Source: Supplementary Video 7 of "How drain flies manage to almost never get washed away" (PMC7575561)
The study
The authors examine the hair that covers adult drain flies (Psychodidae) and film live flies as they meet water as single droplets, sprays, mist, pools and small waves. The flies were wild-caught in houses and used within 48 h of capture; the species is not given.

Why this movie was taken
It belongs to the mist experiments, which imitate natural fog and steamy bathrooms. A household ultrasonic humidifier filled a small clear tank with micrometre-sized droplets (mean diameter about 10 µm), and this fly had been sitting in the fog for several minutes. It is one close-up view from a colour high-speed camera, with no stain or fluorescent marker, so colours and greys are simply how the scene looks. Playback is at 18% of real speed. No clock or scale bar is visible in the two frames supplied; for size, drain flies here are about 2.6 mm long and 1.1 mm wide. The paper does not label the body parts in view; hair covers the fly's whole body and appendages.

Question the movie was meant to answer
What does a drain fly do while it sits in fog, and how does its body interact with water there?

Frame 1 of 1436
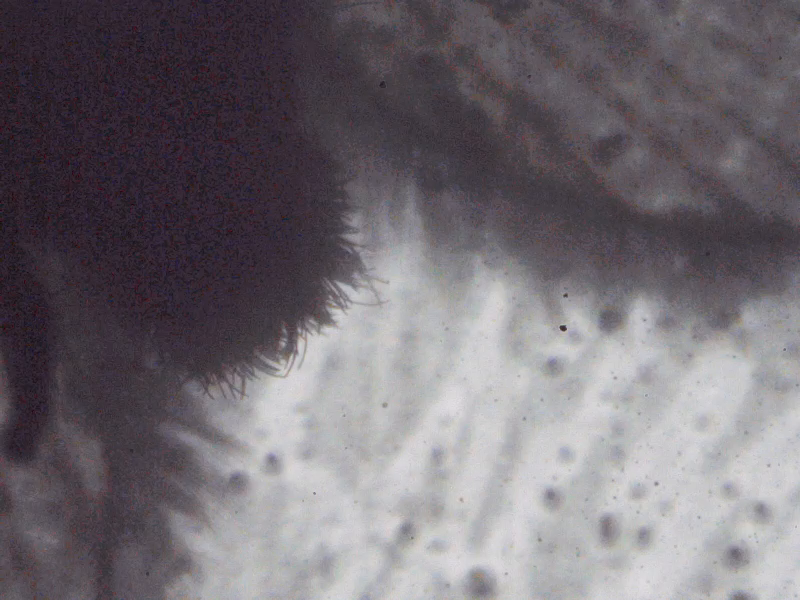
A drain fly carries its water defence on the outside, as a dense coat of hairs, which in insects are non-living cuticular outgrowths. Here a backlit, densely haired part of the body, perhaps the head or the abdomen tip, stands beside what are probably the wings, whose streaks look like veins and hair rows with a hairy margin. The dark rod on the other side may be a leg or antenna.

On other water-repellent insects, waxy hairs hold trapped air, so large drops rest on the tips and roll away. Fog is a harder test: droplets of about 10 µm are light enough to stick to single hairs or slip between them, and merging drops could glue hairs together or flood the air layer. The movie asks whether the coat sheds this water passively, or whether the fly helps by moving or grooming.

After several minutes in fog, the coat does not look flooded. Many hairs at the body's edge still project separately, curved and free, with no water film or large bead between them. Some converge into small tufts, which could be slight wetting or simply overlap. Most of the blurred round spots are probably water droplets away from the focal plane, so they cannot be assigned to the fly. A single frame cannot show whether it is moving.

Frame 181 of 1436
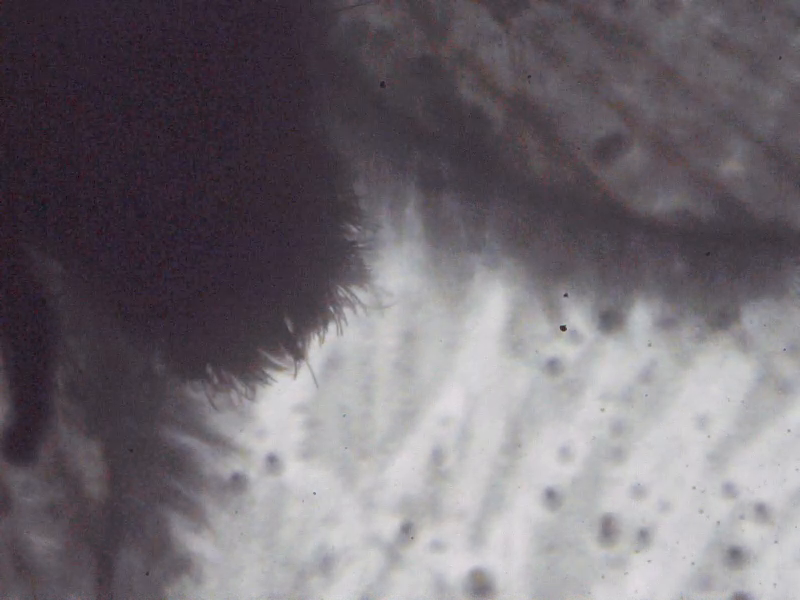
The fly is almost at rest, but late in the interval it begins to slide a slender part out through its hair coat. The fringe makes one small shift early on and then stays nearly still. After that, hairs along the lower edge part, a long bristle comes to point outward, and a dark, narrow shaft appears behind it. Because the bristle advances with a shaft while the wings almost stay put, muscle-driven movement is more likely than water pulling individual hairs together. Hairs on the wing-facing side lose focus, so a slight turn or tilt of the body may be added. No leg sweeps the coat, so this is not obvious grooming.

The hairs still stand separately with no bead bridging them, which supports a coat that stays unflooded without vigorous effort. The large blurred spots hold their places, so most are probably drops stuck to a surface, perhaps wing or tank wall, while some tiny specks change position and may be drifting fog.

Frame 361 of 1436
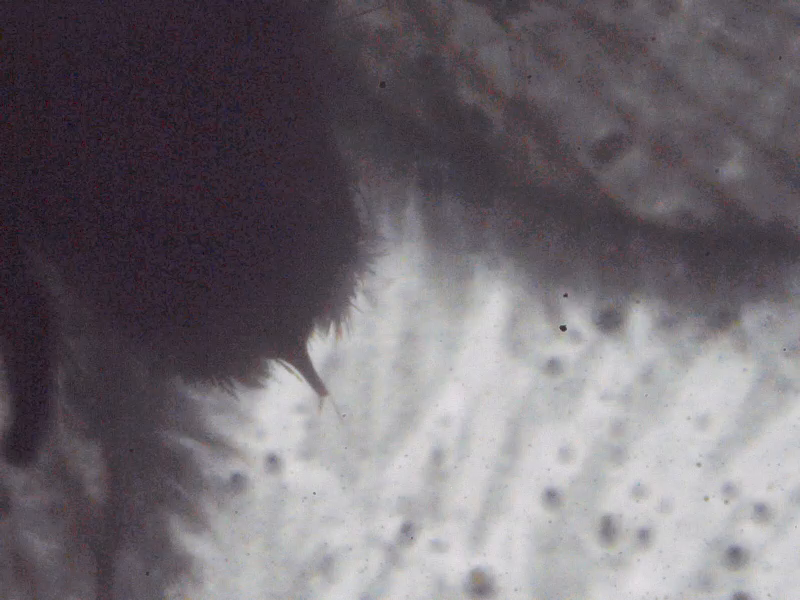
The fly pushes the slender, tapering part farther out through its hair coat, so this is active movement by the animal. A blunt tip bearing two fine bristles slides steadily outward until about mid-interval, then nearly stops and stays extended. The bristles travel with the tip as one unit.

Water gluing hairs into a tuft is a weaker explanation, since that should gather hairs in place rather than advance a blunt shaft. If this is the abdomen tip, the part is probably a terminal appendage. Male drain flies have suitable candidates: in some species the surstyli carry specialised bristles at the tip [PMC4829887], and in others a slender gonostyle ends in two pale setae [PMC12627996]. A female cercus or ovipositor valve is also possible, or, if this is the head, a mouthpart or palp. Muscles, perhaps with blood pressure, probably drive it. Excretion, feeding or posture remain possible purposes, but no fluid is visible at the tip. Neighbouring hairs stay free of beads, and no leg grooms them.

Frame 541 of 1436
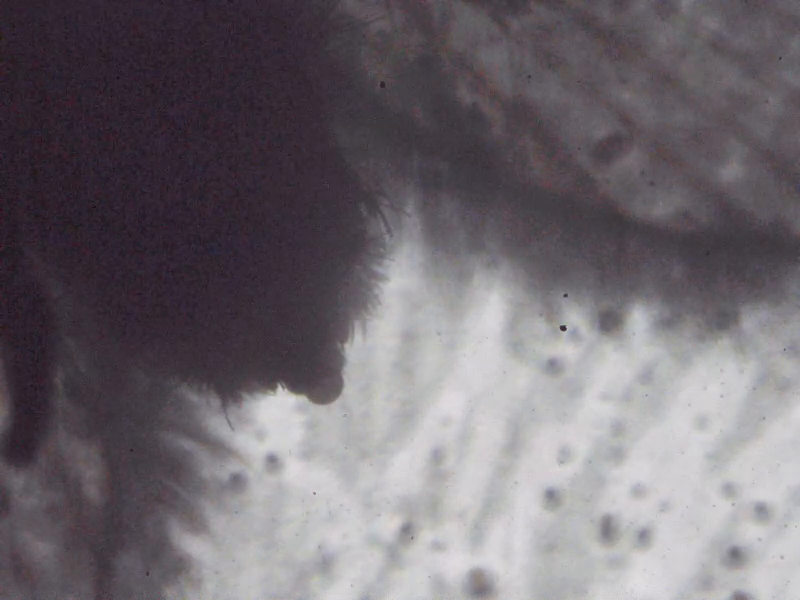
The fly is now bringing a smooth, rounded mass out around the slender part, and excretion of a drop has become a stronger possibility. The shaft is not simply pulled back. Its tip stays nearly in place while small smooth bulges appear on both sides of its base, spread along it and, late in the interval, hide it and its bristles beneath a hairless dome.

The nearly circular outline suits a liquid rounded by surface tension, perhaps released from the anus if this is the abdomen tip. A soft membranous lobe everted by blood pressure would look similar, and a silhouette cannot separate them. The haired body edge also shifts outward, so muscular extension or squeezing is probably under way. Fog water gathering at the tip is less likely, since neighbouring hairs still stand apart without beads. If the dome is liquid, it should go on growing, then detach or be drawn back.

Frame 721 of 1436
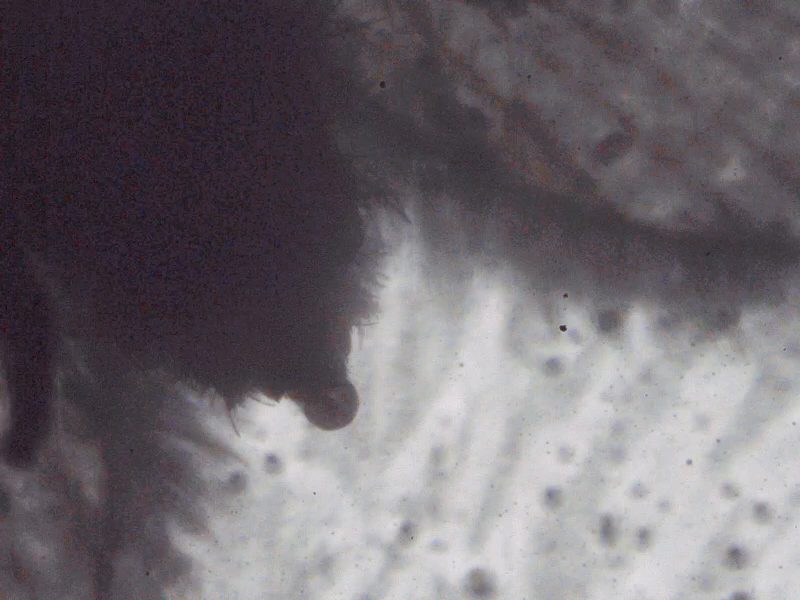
The fly keeps filling the rounded mass at its tip, and a drop of excreted liquid is now the leading explanation. The dome swells from a low cap into most of a sphere, narrowing where it meets the body. Its edge advances quickly at first, then slowly. That need not mean the supply is failing, because a sphere's radius grows ever more slowly at constant inflow.

The smooth round outline and the lighter patch inside fit clear liquid bending the backlight, with surface tension shaping it. A pressurised membranous lobe is less likely but not excluded. Fog capture alone would hardly feed this one site while neighbouring hairs stay beadless.

The drop beads up rather than soaking into the coat, which suggests that the surrounding hairs resist wetting. The body edge makes only small shifts, so any pumping is probably internal, perhaps hindgut muscle if this is the abdomen tip. The drop has not detached.

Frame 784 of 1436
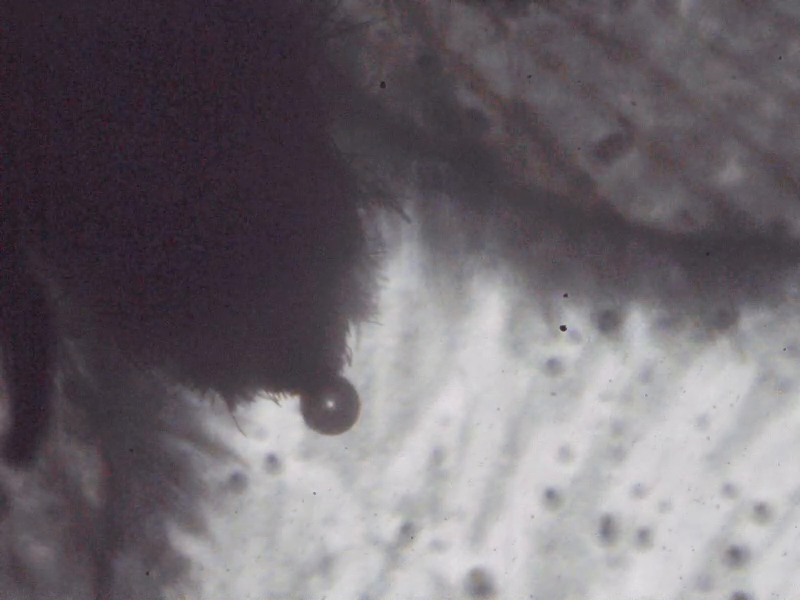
The fly has now presented the excreted drop as an almost complete sphere, still held at the body tip by a narrow contact. Its diameter grows by less than a tenth while its far edge creeps outward, so much of the change is probably the drop being pushed clear and rounding up, with only a little more liquid added.

A small bright spot appears inside and sharpens into a steady central point. A clear liquid ball acts as a lens and concentrates the backlight this way, so the evidence now favours a transparent drop over an everted membranous lobe. Its clarity suggests watery fluid with little solid waste, though a silhouette cannot reveal its chemistry.

Beside the drop, the body edge draws back slightly and hairs stand free above the contact. That fits a water-repellent outlet that limits spreading and could make release easier. What will separate the drop, muscle or an outside force, is not yet visible.

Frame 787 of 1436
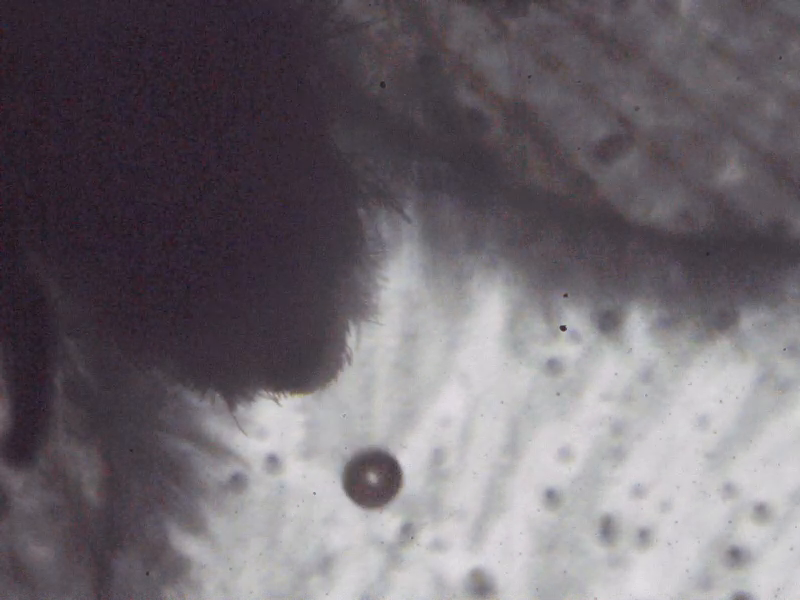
The fly releases the excreted drop cleanly into the air. After creeping outward for about sixty frames, the drop breaks contact and travels roughly 1.4 of its own diameters within three frames, with open background between it and the body. An everted membranous lobe can now be ruled out for the sphere. The authors describe the event as urination and give a drop of 0.2 mm ejected at 0.18 m/s.

The drop stays round, about the same size, with its bright lens spot intact and no visible liquid thread or satellite drop. It leaves behind a smooth, rounded, almost hairless body contour with no obvious liquid on it, probably the bulging wall around the outlet, which still covers the shaft. That supports a poorly wetted surface.

Gravity alone is an unlikely trigger, because at this size surface tension usually far exceeds a drop's weight. Nor does simple falling fit well. A drop falling from rest over this distance would reach only about 0.07 m/s, well below the authors' figure, and the drop departs about 30 degrees off the vertical of the view, close to the line the shaft had pointed along. A quick muscle-driven flick or squeeze probably broke the contact; sharpshooter insects, for comparison, fling drops with an anal stylus [PMC9975225]. No such stroke is resolved here, and the nearby hair fringe scarcely moves, so any action was local and brief. Throwing waste clear would help keep the coat dry.

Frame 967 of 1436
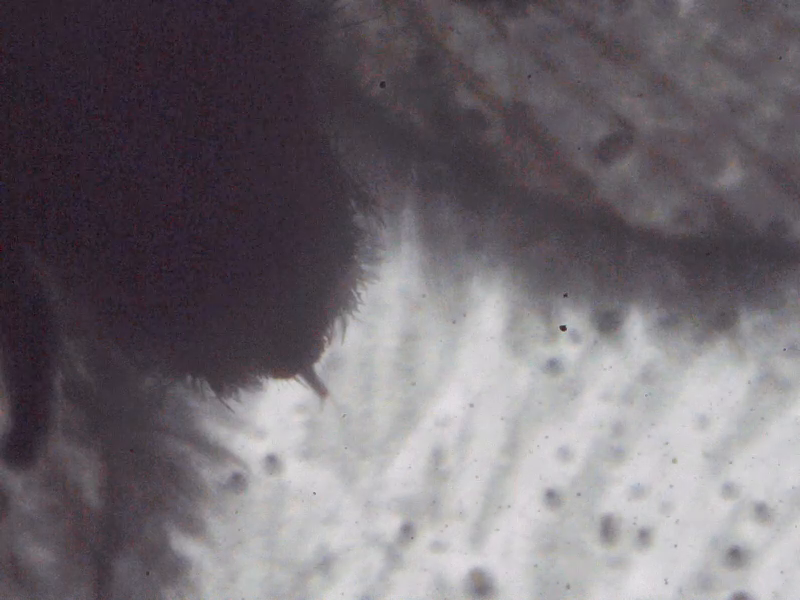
The fly relaxes its outlet after throwing the drop, probably by drawing swollen tissue at the body tip back in. The slender shaft reappears, but its tip holds nearly the same position while the haired body edge beside it recedes slowly and steadily. Most of the newly exposed length therefore comes from the surrounding wall withdrawing, not from the shaft pushing out. Falling blood pressure or muscle retraction could do this, reversing the outward shift seen as the drop formed.

The drop is gone and has not returned to the coat in view. The shaft emerges straight, with no visible bead, and neighbouring hairs stay separate, so little liquid was left behind. The shaft may be a terminal appendage beside the anus; whether it struck the drop remains unknown. A new bulge would suggest a repeating cycle.

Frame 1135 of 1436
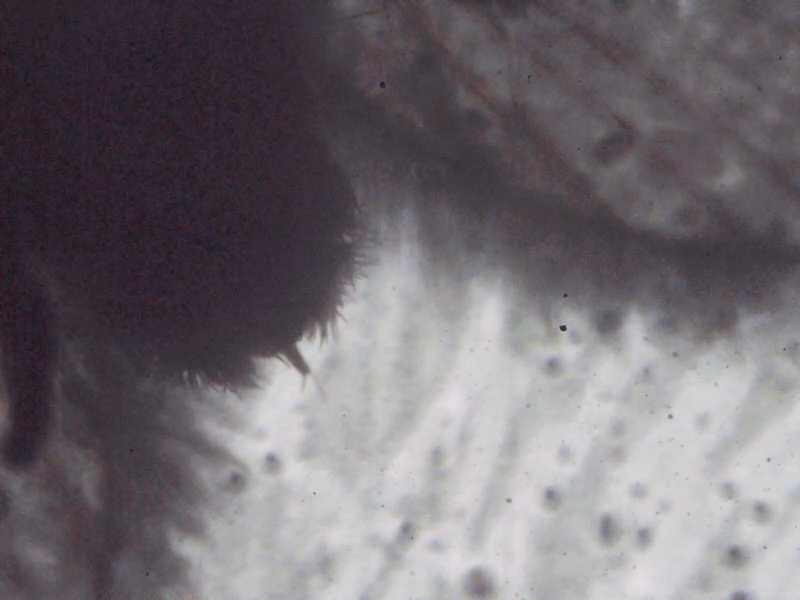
The fly is now drawing the whole body tip back in, shaft included, which extends the relaxation that followed the throw. Earlier the surrounding wall withdrew past a nearly still shaft. Now shaft, base and adjoining haired edge retreat together, slowly and steadily, and the exposed shaft stays about the same length. The wings and the dark rod stay put, so this is local movement of the body part rather than the fly shifting its stance.

The wing-facing flank edges slightly outward as the tip withdraws. That would fit a fluid-filled abdomen shortening, probably as muscles pull its terminal segments inward, although a small tilt could look similar.

No new bulge or drop forms, so a repeating cycle is not supported so far. The shaft's fine bristle stays straight, and hairs beside the outlet stand apart without beads, so the tip still shows no sign of wetting after expelling the drop.

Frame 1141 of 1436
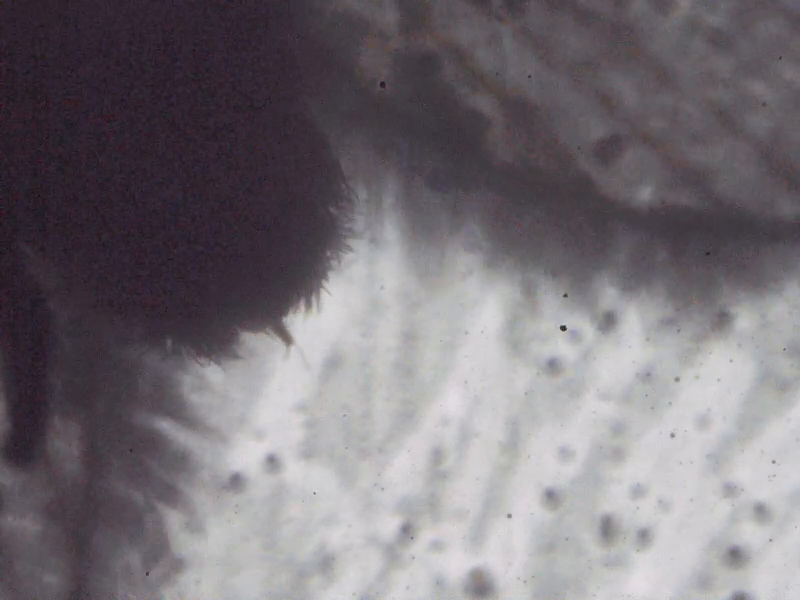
The fly now shifts its body as a unit, a change from the local movement of its tip. Abdomen tip (if that is what this is), shaft, wing and the hairs beneath the body all move together in nearly the same direction, with the tip pulled back from where it had pointed. The movement starts slightly, then most of it happens within about three frames, far faster than the earlier slow withdrawal.

The dark rod stays put, so camera shake is unlikely. It may be a leg with its foot planted while the body moves over it, which would make this a step or a posture adjustment driven by leg muscles. A wingbeat is less likely, because wing and body keep their relative positions.

The blurred spots also stay still as the wing fringe moves off them, so they are probably drops on the tank wall, not water on the wing. The shaft keeps roughly its exposed length, and no drop or bead appears there.

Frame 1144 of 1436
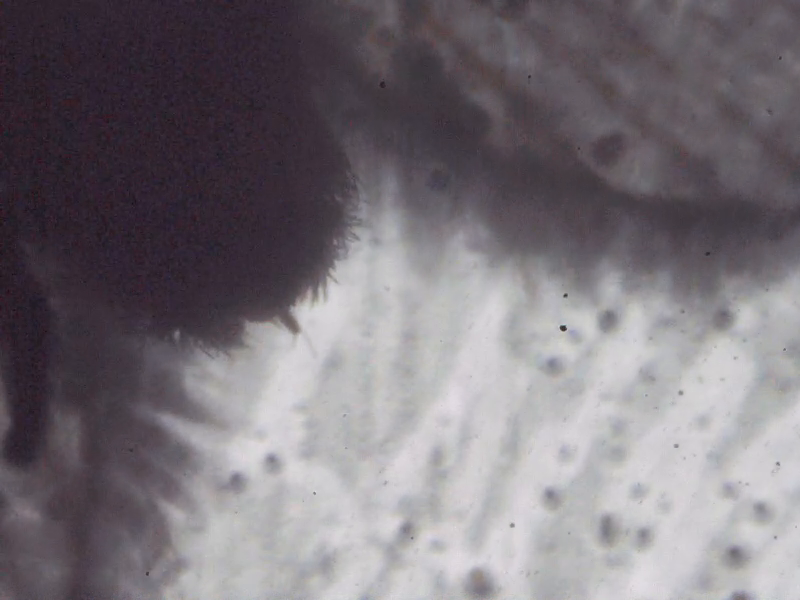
The fly continues the same quick whole-body shift, with the body tip and wing still moving together in the direction the tip had begun to withdraw, and slightly toward the wing side. Much of the wing's movement comes within the first two frames, and shaft and wing move by similar amounts, which fits the legs repositioning or tilting the body better than a wingbeat or another abdominal squeeze. If playback is near 30 frames per second, three frames last only about 20 milliseconds, a plausible time for a leg-driven jerk. The trigger is not visible.

The dark rod again stays put, so a planted leg remains possible. The round spots also hold their places and shape as the wing fringe slides off them, strengthening the view that they are drops on the wall rather than on the fly. The shaft stays exposed with its fine bristle free, and no new drop forms, so this movement is probably separate from excretion.

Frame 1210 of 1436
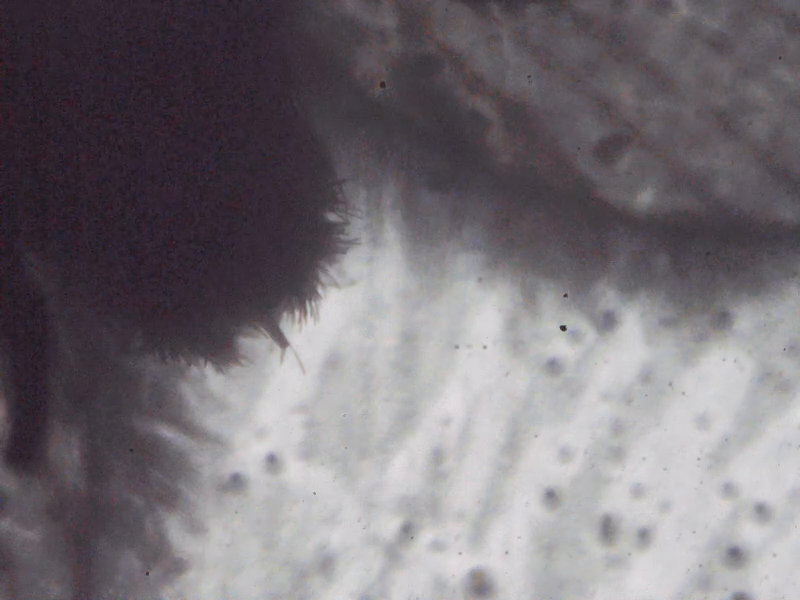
The fly settles back after its quick jerk, as body tip and wing both return toward where they had been. They hardly move at first, make most of the return in one brief step early in the interval, then nearly hold still. That sequence fits leg muscles tilting or lowering the body and then holding a new posture. The wing margin travels somewhat farther than the body tip, so the body may be pivoting, or the wing may be resettling slightly at its hinge. The dark rod barely moves, which still allows it to be a planted leg.

The returning wing fringe slides over round spots that keep their places, again suggesting drops on the tank wall.

The shaft ends slightly more exposed, with both bristles clear, probably through tilt or slight extension. No bulge or liquid surrounds it, and the flank hairs stand apart, so the outlet still looks dry and no second excretion has begun.

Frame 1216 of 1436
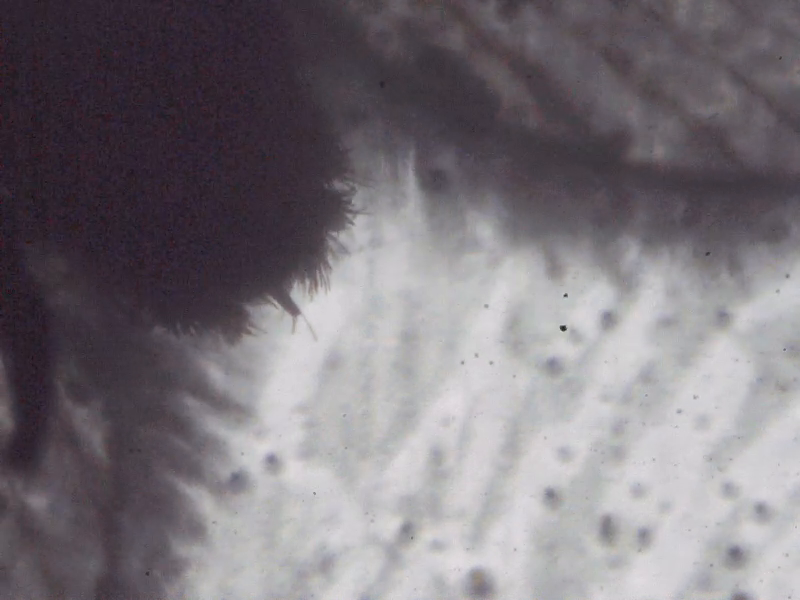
The fly jerks again, and this time the motion looks like a small turn of the whole body. The wing beside the body tip swings farthest, the shaft travels about half as far in the same direction, and the hairy fringe beneath the body slides sideways. All three fit one rotation of a few degrees about a point out of view, probably nearer the legs, so a wingbeat is not needed. The wing is still moving as the tip slows, so a slight wing shift may be added.

The rod's end keeps its place while its upper part seems to lean, which favours a planted leg pivoting under the body. My last note's held posture was therefore only a pause. Whether the fly is repositioning or shaking off water is unclear: no drop visibly leaves it.

The dark spot seen through the wing stays fixed while the wing moves, so it is probably on the tank wall. The shaft and bristles remain bead-free.

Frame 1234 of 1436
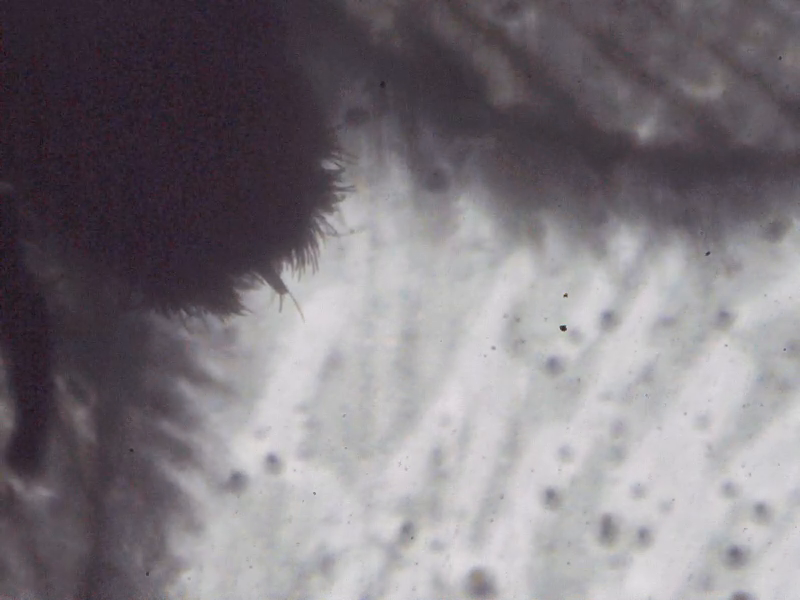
The fly ends its jerk with a small rebound and then draws its body back slowly. The wing margin rises a little further at first and drops partway back; then body tip, shaft and wing drift together, fairly smoothly, back the way the tip has been withdrawing. The far end of the dark rod stays nearly in place, so legs with planted feet are probably bracing and then drawing or tilting the body. A small tilt is likely, because several flank hairs, including one long one, come into clearer view.

That clearer view shows the coat holding captured water. A small round bead sits on the long flank hair, and a larger one beside a hair tuft nearer the body. Both move with the hairs, as drifting fog would not, so they are probably droplets caught from the fog. Scaled to the authors' 0.2 mm for the expelled drop, they are roughly 13 and 20 micrometres across, one or a few fog droplets each. A curved hair in much the same place carried no bead at the start, so capture has probably happened since. Neighbouring hairs still stand apart with no film between them.

The shaft keeps about the same exposed length, so the abdomen shows no sign of pumping. Shaft and bristles carry no visible bead, and no drop is shed, so the movement looks postural.

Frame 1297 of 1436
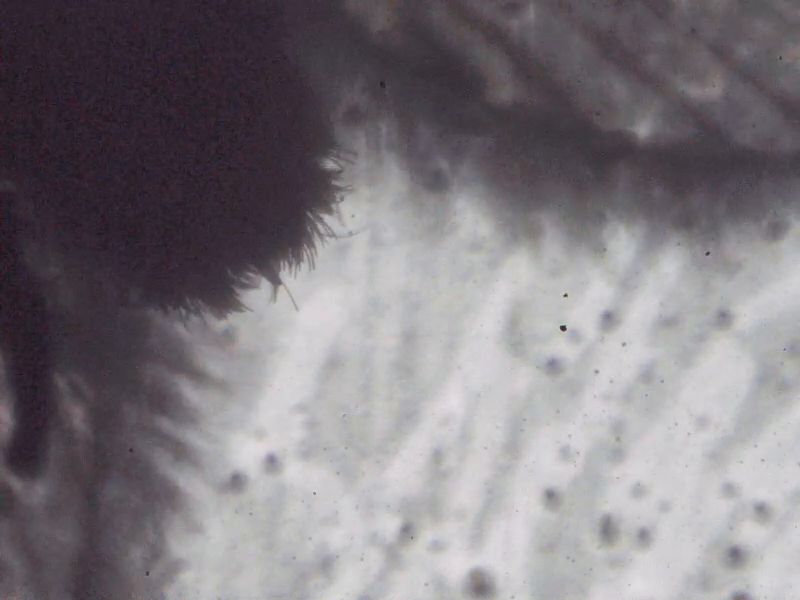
The fly rocks its body out and back instead of continuing the drift described last time, so that drift was one phase of repeated posture adjustment. Wing and body tip first move together in the direction the tip points, then hold almost still for about thirty frames. They return in a quicker step, overshoot by about as far as they had first moved out, and then ease most of the way back. The rod's far end barely moves throughout, so leg muscles probably flex and brace over planted feet. A wingbeat is unlikely because wing and tip reverse together.

The wing finishes near its starting place, but the shaft ends slightly farther back and less exposed among its hairs. A little further retraction of the terminal segments may therefore be added to the rocking, although tilt could also hide the base.

No bulge or drop appears at the outlet, and the bristles stay clean. The two small beads, on the long flank hair and beside the tuft, stay attached through the whole rocking cycle. That is what surface adhesion would predict for droplets this small: they weigh so little that a slow rock cannot shake them loose. Small specks change around the fly, probably drifting fog. The trigger for the rocking remains unknown.

